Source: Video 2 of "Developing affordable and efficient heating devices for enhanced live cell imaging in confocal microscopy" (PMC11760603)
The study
The authors build two low-cost heaters for a confocal microscope stage, an aluminum heat plate and a wireless mini-heater, and test them by filming fluorescent proteins in living Arabidopsis thaliana under heat.

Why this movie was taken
It tests the heat plate on hypocotyl cells of a whole seedling, during heating and afterwards. The seedling (transgenic line #13, made in the hsp70-4-2 mutant) carries the heat shock protein AtHSP70-4 tagged with YFP and driven by its own promoter. Green is YFP, so it reports where the tagged protein is and how much there is. The seedling is mounted in water under a coverslip; the plate warms the sample to about 36°C. In this experiment the plate was switched off after 75 min, with no active cooling. Single panel, 40x objective, one image every 5 min; the printed clock runs from 0 to 140 min. No scale bar is visible in the frames supplied.

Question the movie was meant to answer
Do the amount and the distribution within cells of YFP-AtHSP70-4 change during heating and after the heater is switched off, and if so, when and where?

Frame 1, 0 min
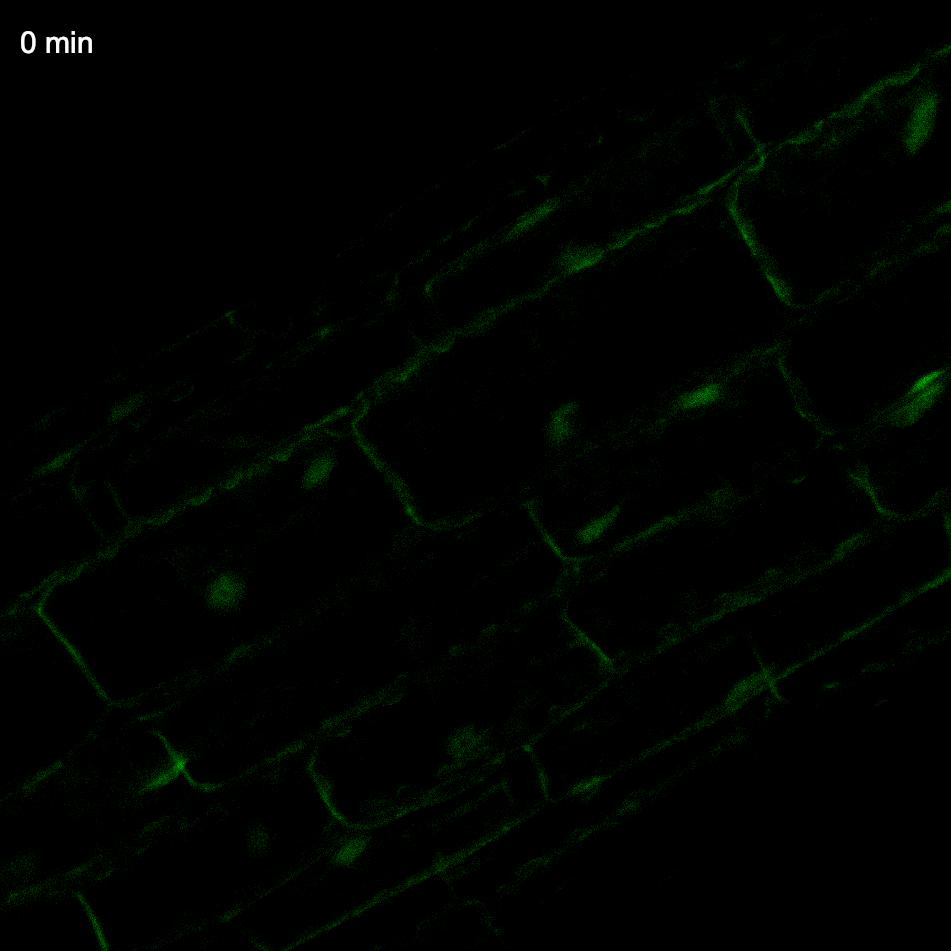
These elongated hypocotyl cells, probably epidermal or outer cortical, are each mostly vacuole, which presses the cytoplasm into a thin layer against the walls. AtHSP70-4 is a cytosolic and nuclear chaperone: it uses ATP to bind and release exposed hydrophobic stretches of proteins, helping them fold and limiting aggregation. In plants generally, heat unfolds proteins and draws HSP70 onto them, which is thought to free heat shock factors that then switch on chaperone genes. Because the fusion is driven by its own promoter, warming could raise its amount through new synthesis, move existing protein, or both. Switching the plate off later asks whether either change reverses.

At clock 0 the cells hold a modest basal pool of YFP-AtHSP70-4, consistent with a chaperone also needed without stress. The protein lies in thin peripheral cytoplasm, strongest along some end walls, where the layers of neighbouring cells abut and wall autofluorescence could contribute. It also fills oval to spindle-shaped bodies, one in many cells, that are almost certainly nuclei; they look as bright as or brighter than the cytoplasm, though the thinness of that layer may exaggerate the difference. The vacuoles are dark, and I see no clear cytoplasmic foci. This is the baseline for judging heat-induced accumulation or relocation.

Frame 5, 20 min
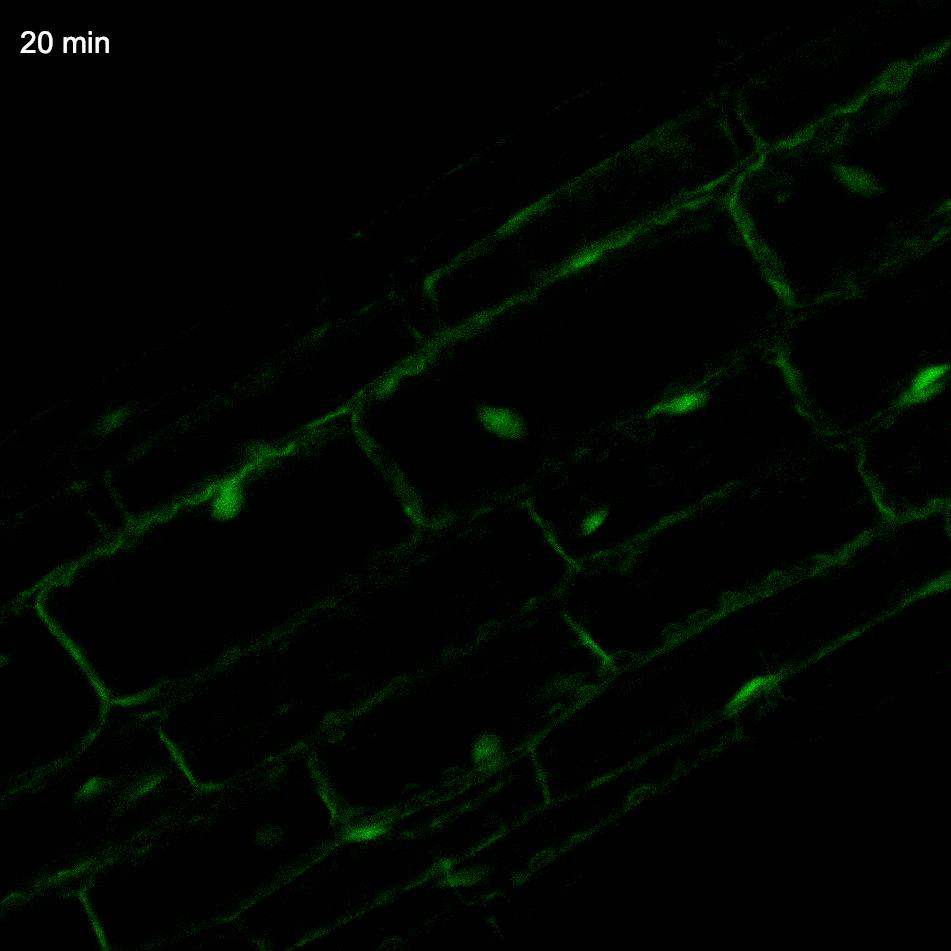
The cells appear to be starting to accumulate YFP-AtHSP70-4 in both cytoplasm and nuclei. The rise is uneven at 5 and 10 min, then clearer at 15 and 20 min, when the peripheral cytoplasm is about twice as bright as at the start and the nuclei of two large neighbouring cells have more than doubled. Since both compartments gain signal, simple transfer from one to the other is unlikely to explain it. New synthesis from the heat-responsive promoter is possible, but part of the cytoplasmic rise is present within 5-10 min, too soon for much protein to be made and for YFP to become fluorescent, so a focus shift as the sample warms probably contributes. In the same study's leaf epidermis film at 36°C, the same fusion stays flat for about 45 min before it climbs, which also argues against rapid synthesis here, although the tissue differs. I still see no clear foci.

The nuclei also move. In one large cell, the nucleus travels from mid-cell to the side wall by 15 min and starts to slide along it by 20 min, joined to peripheral cytoplasm; its neighbour's nucleus drifts toward their shared end wall. Arabidopsis nuclei are known to travel by actin and myosin, which is probably the mechanism here; without an unheated control, heat cannot be assigned as the cause.

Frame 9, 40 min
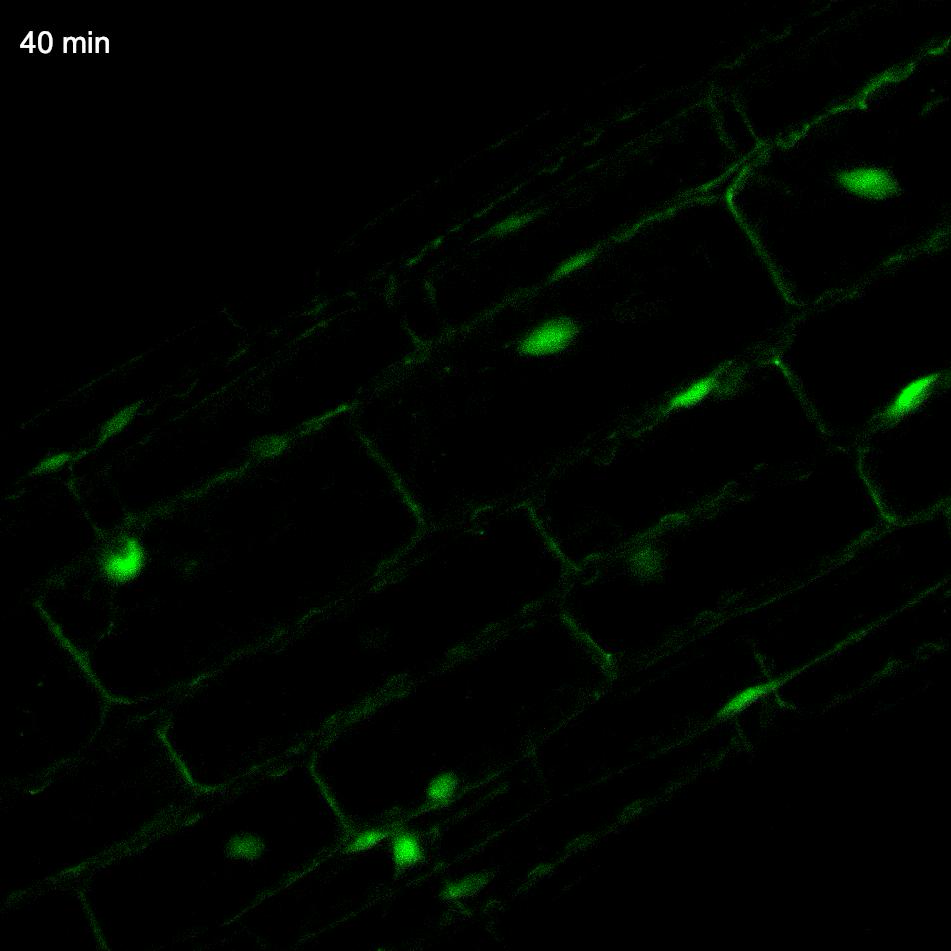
The cells are now concentrating YFP-AtHSP70-4 in their nuclei. Several nuclei followed throughout brighten, most clearly by 35 and 40 min, while the peripheral cytoplasm stays faint and in places looks thinner and dimmer than at 20 min. This weakens my earlier case against transfer: net import may now contribute alongside new synthesis. In mammals the carrier Hikeshi brings HSP70 into heated nuclei, and Arabidopsis has a related protein, so heat-driven import to protect nuclear proteins is plausible. Focus drift still matters, since some nuclei appear or vanish between frames.

The large cell's nucleus travels along the side wall toward the far end, mostly by 30 min, and changes from flattened to rounded. At 40 min it has a dark notch, possibly a nucleolus excluding the fusion, and a thin cytoplasmic strand running toward the end wall. Its neighbour's nucleus reverses, moving away from their shared end wall. I see no convincing cytoplasmic foci.

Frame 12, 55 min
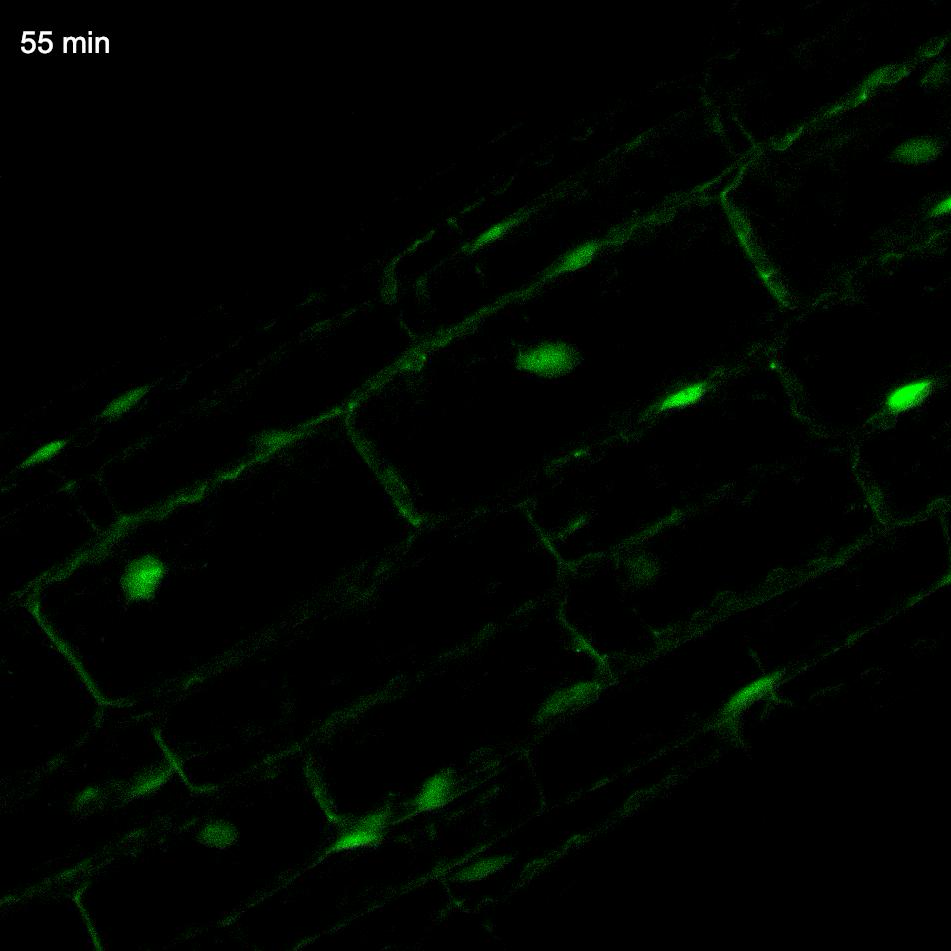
The cells keep YFP-AtHSP70-4 concentrated in their nuclei, but I see no clear further build-up. Nuclei in view throughout stay bright without rising together: one remains very bright, while the central cell's dims, recovers and dims slightly again. Several others enter or leave view within five minutes, so focal depth probably explains much of this fluctuation. Nuclear gain may be slowing as import, export and synthesis approach balance, though one optical plane cannot establish a plateau.

The peripheral cytoplasm is again broad and continuous along some side and end walls at 55 min, so its apparent thinning at 40 min no longer supports net transfer into nuclei. I still see no convincing heat-induced foci.

Nuclear movement continues, so the cells remain active: one nucleus moves along its cell away from the nearby end wall, mainly after 45 min. The large cell's nucleus shifts slightly inward from the side wall and loses its notch, leaving the nucleolus interpretation unconfirmed.

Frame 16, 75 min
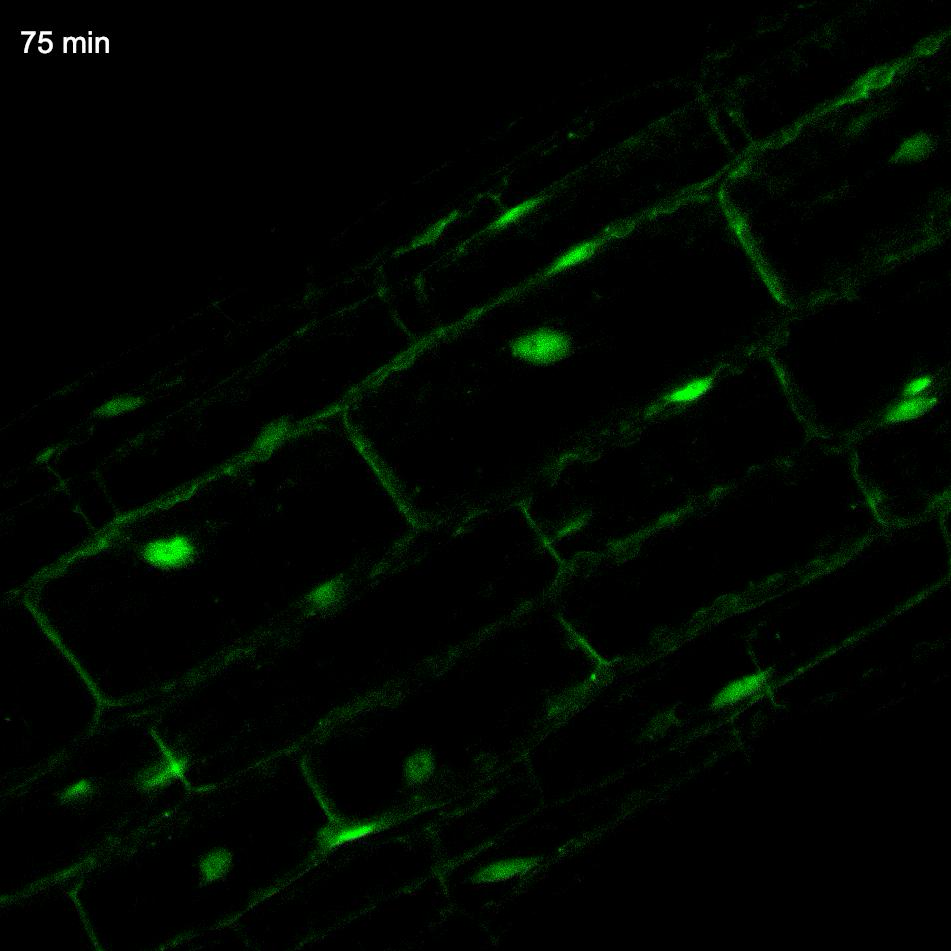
By the last heated time point, the cells hold more YFP-AtHSP70-4 than at 55 min, in both compartments. The nuclei of the large cell and the central cell brighten by 65 min, and a flattened nucleus along the side wall gains by about two thirds by 75 min, while the peripheral cytoplasm is roughly a third stronger at 75 min. Some bodies visible at 55 min vanish and return at 75 min, so the two planes are probably partly matched and the comparison is fairer than most. Continued synthesis is therefore plausible, but the cytoplasmic rise rests mainly on one frame and not every nucleus gains. The brightest nuclei now approach the top of the recorded range, so further gain in them would be partly hidden.

The large cell's nucleus regains a dark notch from 65 min. The central cell's nucleus has a small dark spot from 65 min, and a rounded lower nucleus has a dark centre at 75 min. This renews the case for nucleoli excluding most of the fusion, though no nucleolar marker confirms it. The large cell's nucleus also moves back from the nearby end wall. At one very bright nucleus, two bodies separate from 65 min, probably overlapping nuclei or a lobed one rather than division. I see no convincing cytoplasmic foci.

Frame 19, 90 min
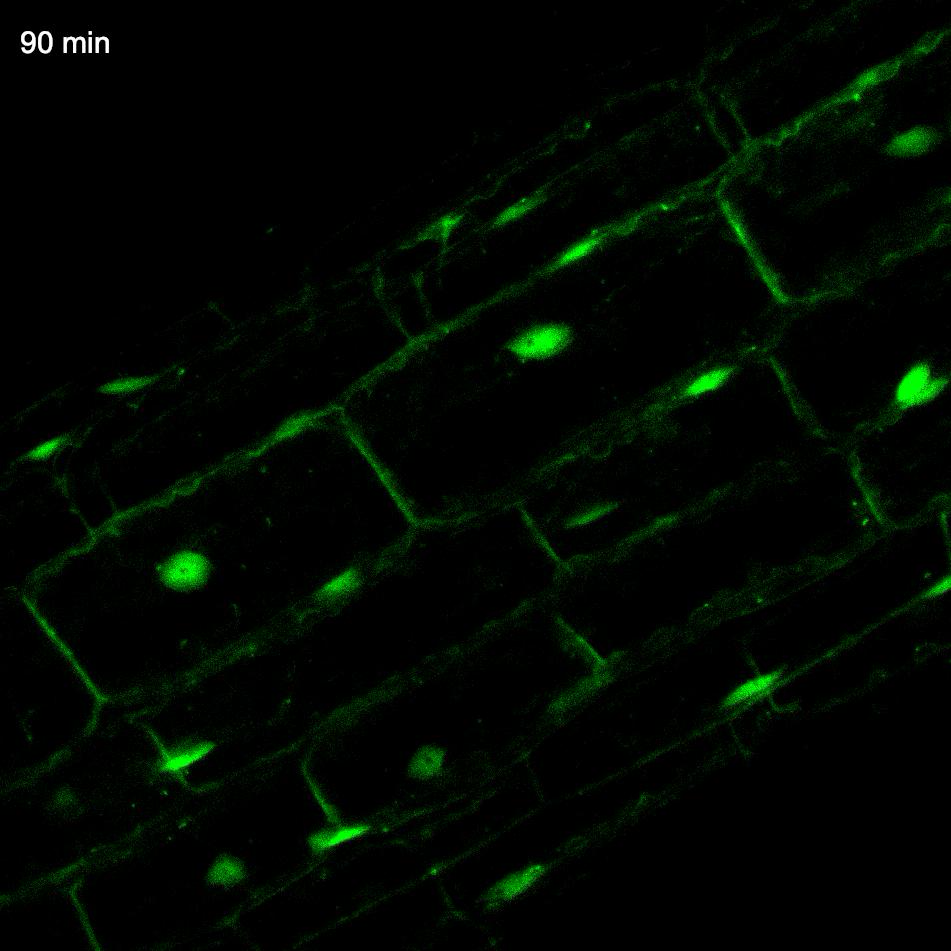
The cells go on accumulating YFP-AtHSP70-4 through the first 15 min after the plate is switched off. By 85 and 90 min the peripheral cytoplasm is about 15% brighter than at 75 min, and end-wall cytoplasm gains more. Several nuclei also rise, while the brightest sit near the top of the recorded range, so their gain is underestimated. Nuclear export alone cannot explain this, because nuclei do not lose signal while cytoplasm gains. Without active cooling the tissue probably stays warm for part of this time, and copies made earlier may still be becoming fluorescent. In other Arabidopsis seedlings, a heat-induced HSP17.6 promoter reporter also reached its peak after a one-hour 37°C treatment had ended (PMC9012957). The flattened nucleus beside an end wall sharpens abruptly by 85 min, more likely entering focus than gaining protein.

The large cell's nucleus moves inward from the side wall, mainly by 80 min, and rounds up as its notch gives way to a small central dark area; the central cell's nucleus keeps its own small dark spot. Both strengthen the nucleolus interpretation. Small isolated puncta, at most about five per frame until 80 min, rise abruptly to 15-18 at 85 and 90 min, including a cluster near one end wall. They could be chaperone-rich foci, but cross-sectioned cytoplasmic strands or autofluorescent organelles remain possible.

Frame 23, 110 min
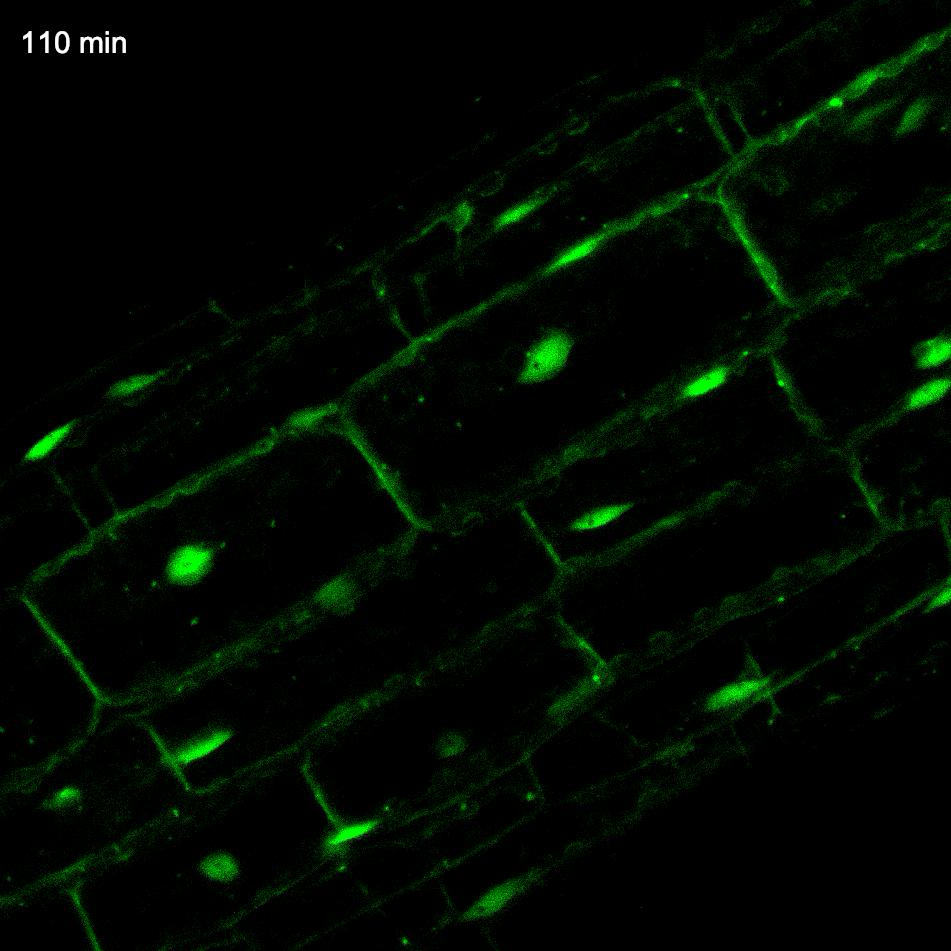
The cells keep gaining YFP-AtHSP70-4 even 35 min after the plate is switched off, with no loss and no net export from nuclei. Peripheral cytoplasm at 110 min is about 10-25% brighter than at 90 min and clearly above the last heated frame. The large cell's and central cell's nuclei stay bright, but they are near the top of the recorded range and can no longer show much increase. Some fainter nuclei brighten while others dim and blur, so focal depth probably drives those opposing changes. The rise after heating suggests that transcripts or immature fusion made during the heat are still yielding fluorescent protein. Cooling itself may also brighten YFP somewhat, and the sample temperature here is unknown.

The paired bodies separate fully by 95 min and stay apart, supporting two nuclei, probably in neighbouring cells, over a lobed one. One develops a large dark area from 100 min. The central nucleus turns obliquely by 100 min, and its small dark spot stays near the same tip as it turns, as a fixed nuclear compartment would. The large cell's central dark area fades to a faint trace, perhaps because that nucleus is now so bright. The end-wall cluster of puncta disperses or leaves focus, but isolated puncta reach about 30 across the field at 95, 100 and 110 min. Most appear in a single frame and a few persist over 10-15 min; foci remain possible, not established.

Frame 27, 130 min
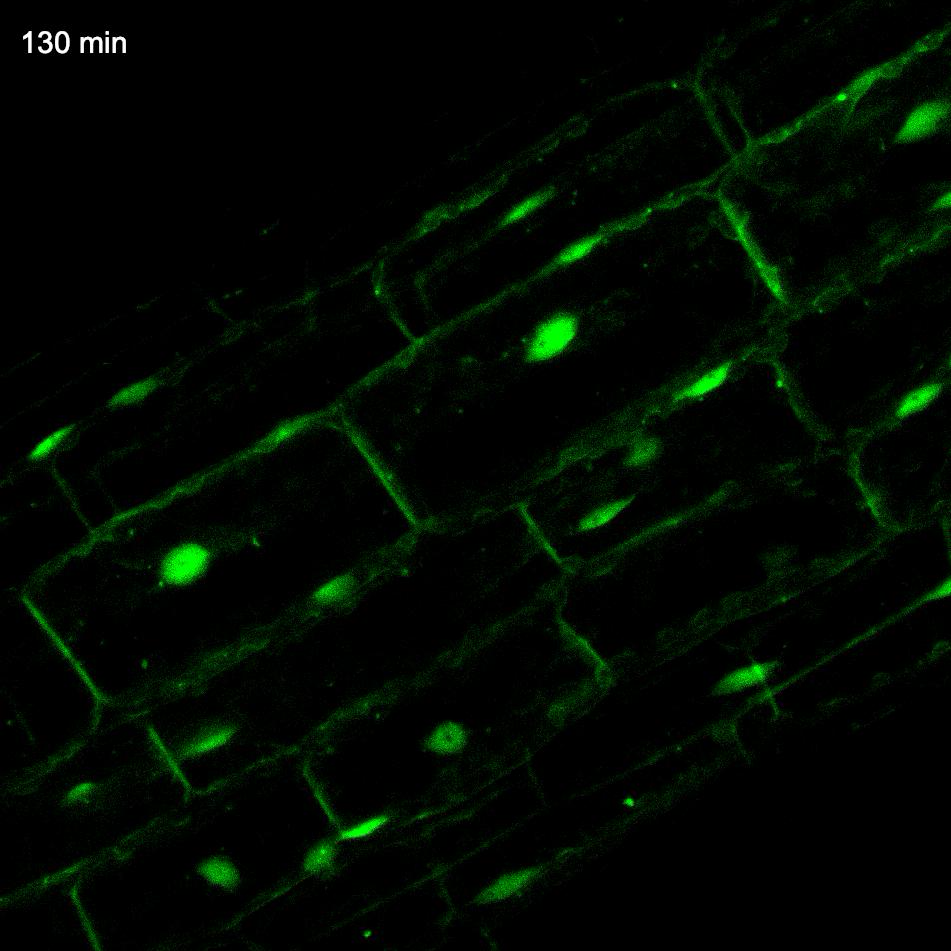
The cells appear to stop accumulating YFP-AtHSP70-4 in the cytoplasm. Peripheral cytoplasm is brightest at 120 and 125 min, then returns by 130 min to about its 110 min level, still well above the last heated frame. The central cell's nucleus brightens again, mainly by 125 min, and the large cell's nucleus changes little; because both reach the top of the recorded range, neither slow gain nor slow loss could be read from them. Some flattened nuclei dim and other nuclei come into view, which suggests changing focal depth rather than a shared recovery response. Since cytoplasm does not gain as nuclei dim, net export is not evident. A plateau 55 min after switch-off would fit a stable fusion whose supply has fallen, although synthesis balanced by degradation would look the same.

A rounded nucleus in a lower cell shows a dark centre in every frame from 115 to 130 min, as expected if the nucleolus excludes most of the fusion. The central nucleus also keeps its small dark spot, fainter by 130 min as the nucleus brightens. One of the paired nuclei fills in its large dark area by 120 min before leaving view by 130 min, so not every gap need be nucleolar. Two puncta at cell borders persist throughout, while interior ones come and go; neither pattern establishes chaperone foci.

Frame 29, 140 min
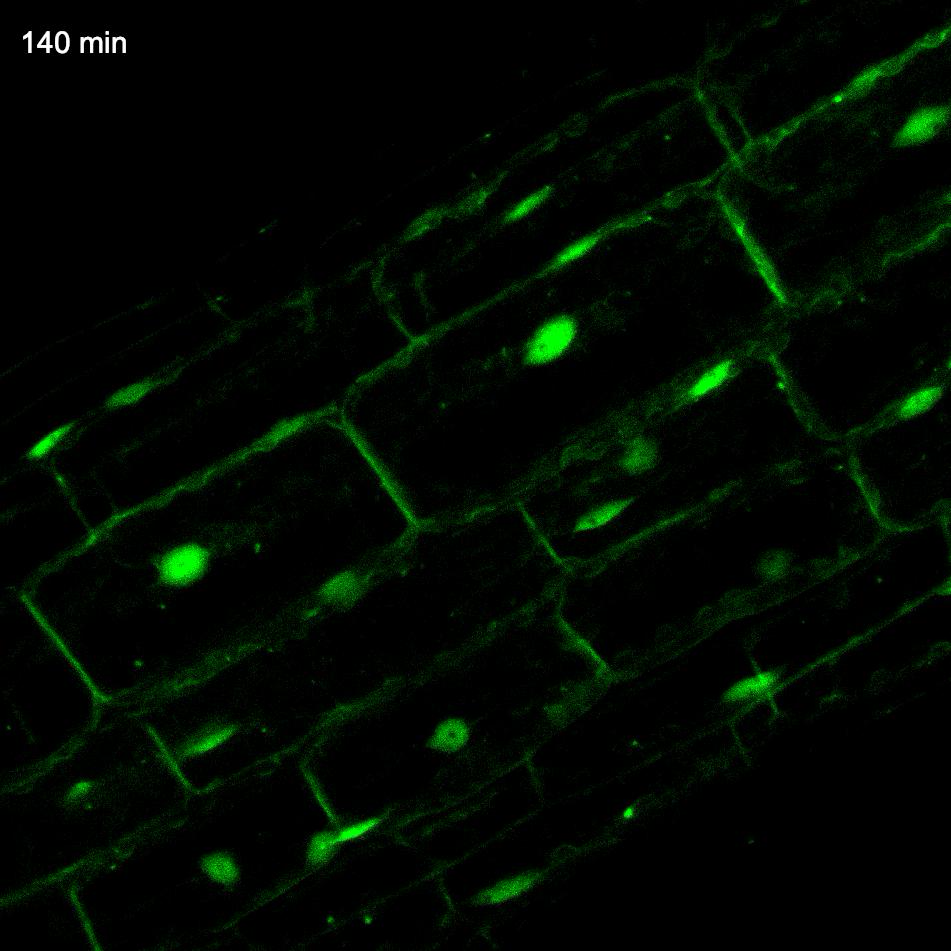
The cells hold YFP-AtHSP70-4 at a plateau in the cytoplasm at the end of the movie, 65 min after the plate was switched off. Peripheral cytoplasm is about as bright as at 130 min, roughly three times its level at the start and about 20-40% above the last heated frame. The central and large cells' nuclei stay bright, but too close to the top of the recorded range to reveal a small change. Several fainter nuclei dim together at 135 min and return by 140 min, too brief for protein loss and resynthesis, so this is probably a focus change. The recovery is therefore continued accumulation followed by retention, without coordinated loss or net export. That fits delayed production from the heat response and slow turnover of the fusion, although balanced synthesis and degradation are not excluded.

The rounded lower nucleus keeps its dark centre in both new frames, which strengthens the nucleolus interpretation. The central nucleus also keeps its small dark spot, present in the same part of the nucleus since late heating; its persistence makes a stable nuclear compartment more likely, though it is too small to identify. Isolated puncta are fewer than at 110 min, about half as many by 140 min. Border puncta persist but remain unidentified, leaving heat-induced foci undemonstrated.

